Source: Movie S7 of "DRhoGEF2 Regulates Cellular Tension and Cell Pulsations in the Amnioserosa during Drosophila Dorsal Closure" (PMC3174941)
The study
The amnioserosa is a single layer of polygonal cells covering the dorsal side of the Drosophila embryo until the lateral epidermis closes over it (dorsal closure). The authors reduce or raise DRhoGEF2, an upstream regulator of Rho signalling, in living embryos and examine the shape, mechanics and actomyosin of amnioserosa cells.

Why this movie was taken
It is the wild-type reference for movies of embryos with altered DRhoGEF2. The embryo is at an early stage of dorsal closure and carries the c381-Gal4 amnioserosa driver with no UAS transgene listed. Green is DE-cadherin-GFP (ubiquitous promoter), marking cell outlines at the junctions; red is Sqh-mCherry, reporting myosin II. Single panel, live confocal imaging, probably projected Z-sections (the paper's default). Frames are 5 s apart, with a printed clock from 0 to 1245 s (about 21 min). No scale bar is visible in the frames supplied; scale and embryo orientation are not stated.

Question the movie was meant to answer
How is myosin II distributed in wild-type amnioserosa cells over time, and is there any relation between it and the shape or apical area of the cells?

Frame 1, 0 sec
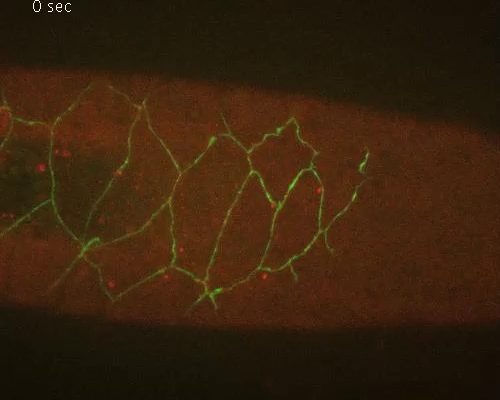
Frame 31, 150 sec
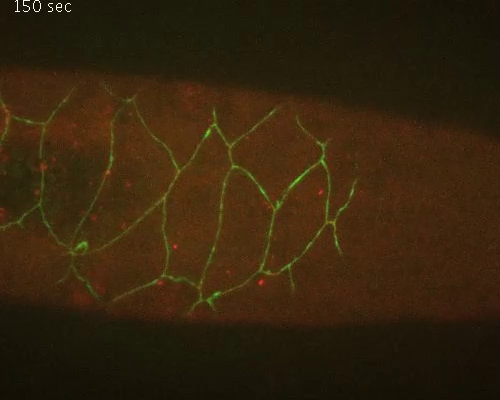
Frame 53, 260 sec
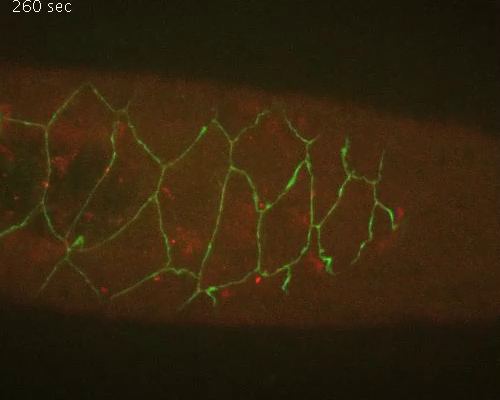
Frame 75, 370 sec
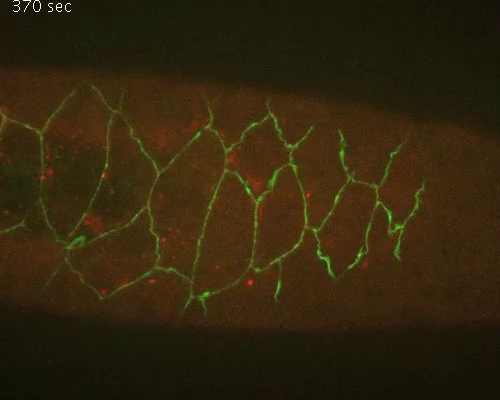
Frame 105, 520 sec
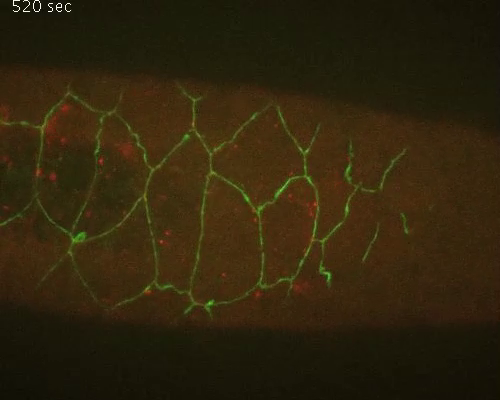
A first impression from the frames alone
A DE-cadherin hook becomes a rounder, upright ring at a multicellular vertex. Seen in frames: a cadherin-rich hook lies along the oblique junction at the start. By about 530-565 s it stands more upright with a dark centre, and it remains a small loop to 1245 s, although it sometimes looks filled or open (for example 885-890 s). It stays attached to the same vertex while neighbouring cells pulse. The summary noted its persistence; the gradual rounding and reorientation are additional. Inference: it could be the shrunken apex of a delaminating cell, a junctional membrane fold, or a detached cadherin loop. Established knowledge: a minority of amnioserosa cells leave the sheet during closure. The lack of steady closure over about 21 min makes an actively finishing extrusion less likely here.

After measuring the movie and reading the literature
Bright cadherin loop persists at a cell corner
In one living fly embryo, one tiny bright loop of the cell-adhesion protein cadherin stays at a corner between cells for about 21 minutes, swaying and changing shape, and it may be a known kind of membrane infolding, although the movie cannot rule out the last remnant of a shrinking cell.

What cannot be decided comes first: this movie has no depth, membrane, nuclear or caspase information, so the identity of the object is inferred. The evidence is one loop, in one of five movies looked at.

The amnioserosa sheet is pulsing, and at one crowded corner sits a small, very bright DE-cadherin structure. It is real: present in 16 of 16 sampled frames and 20 of 20 registered averages, moving with the tissue, unsaturated, with no repeated frames. It is about four times as bright as the junction reference.

The first reader's description is partly right. There is a hook at the start, but a faint return limb is already present in frames 1-14. A lumen is clearest near frames 119-134 and 205-232. It is not a permanently closed ring: my closure measure is positive in only 6 of 13 windows, and has no matched control. Rounding is not steady: aspect ratio is about 1.8 for three quarters of the movie and 1.5 in the last, with re-elongation to about 2.2 near frame 180. The axis turns on balance from about 30 to 49 degrees but swings between 20 and 58, and is still about 31 at the time the reader called it upright. The vertex itself spreads into a chain of branch points.

What is it? In frames 35-46 an ordinary junction can be followed beneath the loop, which suggests a side structure rather than a hairpin of that junction. But this holds in only 2 of 9 early windows, overlapping frames where loop tracking failed, and hairpins do form and straighten elsewhere in this movie. Against a delaminating cell, there is no steady shrinkage, and red exceeds nearby junctions in only 5 of 10 windows, by at most 4.7 grey levels. For it, blob area falls from 117 to 86 pixels in the last 50 frames, and early delamination need not show a myosin ring.

The best reading, about even odds, is a cadherin-rich membrane infolding. DE-cadherin-positive tubular invaginations are already reported in wild-type amnioserosa of this stage (PMC2763285), and excess junction ruffles when not removed (PMC6291457). What is left is one loop followed for 21 minutes.

No matching ring was seen in the four other movies, by eye only. The source paper's searched text and Figures 3, 5 and 6 do not mention or show it. I score it low: a real, probably ordinary structure of undecided identity.

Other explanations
1. Shrunken apex of a delaminating or residual cell (about 22%). For: ring-like appearance with a lumen, crowded vertex at the start, late fall in blob area (117 to 86 px); amnioserosa delamination can end in a rosette (PMC12402285). Against: no steady reduction over 21 min (area was 65 px at frames 26-50), and red above nearby junctions in only 5 of 10 windows and never by more than 4.7. Not decisive: early delamination shows no junctional myosin build-up at first and punctate myosin later, and this red channel is weak.
2. Curl of excess junction packed at the vertex (about 20%). For: hairpins of comparable size form and straighten in the same movie (about frames 157-193); ruffled junctions are known (PMC6291457); base under the loop not continuous in 7 of 9 windows. Against: continuous base in 2 of 9 windows; this loop never straightened.
3. Detached endosome or cadherin vesicle (about 4%). Against: attachment seen in almost every registered average.
4. Focus, projection or display artefact (about 4% for existence). Against: persists and moves with the tissue. For the apparent opening and filling, focus and a lumen only a few pixels wide may well be responsible.

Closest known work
Nearest: PMC2763285 (opened at keyword passages): DE-cadherin and other junctional proteins in tubular membrane invaginations of wild-type stage 13-14 amnioserosa, mostly in the junctional plane, some appearing to give off vesicles. Same tissue, similar stage, same protein. Left as possibly new: one loop followed at 5-s intervals for 21 min at a vertex, with intermittent lumen and no vesicles noticed. I did not view that paper's figures, so loops may already be visible there.
PMC6291457 (opened): junction length and ruffling depend on endocytosis; no closed loop in the text read.
PMC12402285 (opened): amnioserosa delamination, rosettes, actomyosin ring; resembles a small apex at a vertex, differs in progressive removal.
PMC3208594 (opened at keywords): cadherin forms in dorsal closure; no loop found.
PMC10775355 (not opened; abstract only): no neighbour changes in amnioserosa; bears only on the vertex spreading.

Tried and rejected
First closure search wandered off the loop; rejected, and its control is not matched to the later measure. Whole-blob aspect ratio includes the stalk and exaggerates elongation. The restricted tracker fails near frames 39-50 (diameter about 3 px). A simple hairpin of the oblique junction is weakened, not excluded: the base is continuous in 2 of 9 windows. A relation between loop shape and the area of neighbouring cells was not measured, so 'deformed by pulsation' is inference. No scale bar, so no absolute size is claimed.

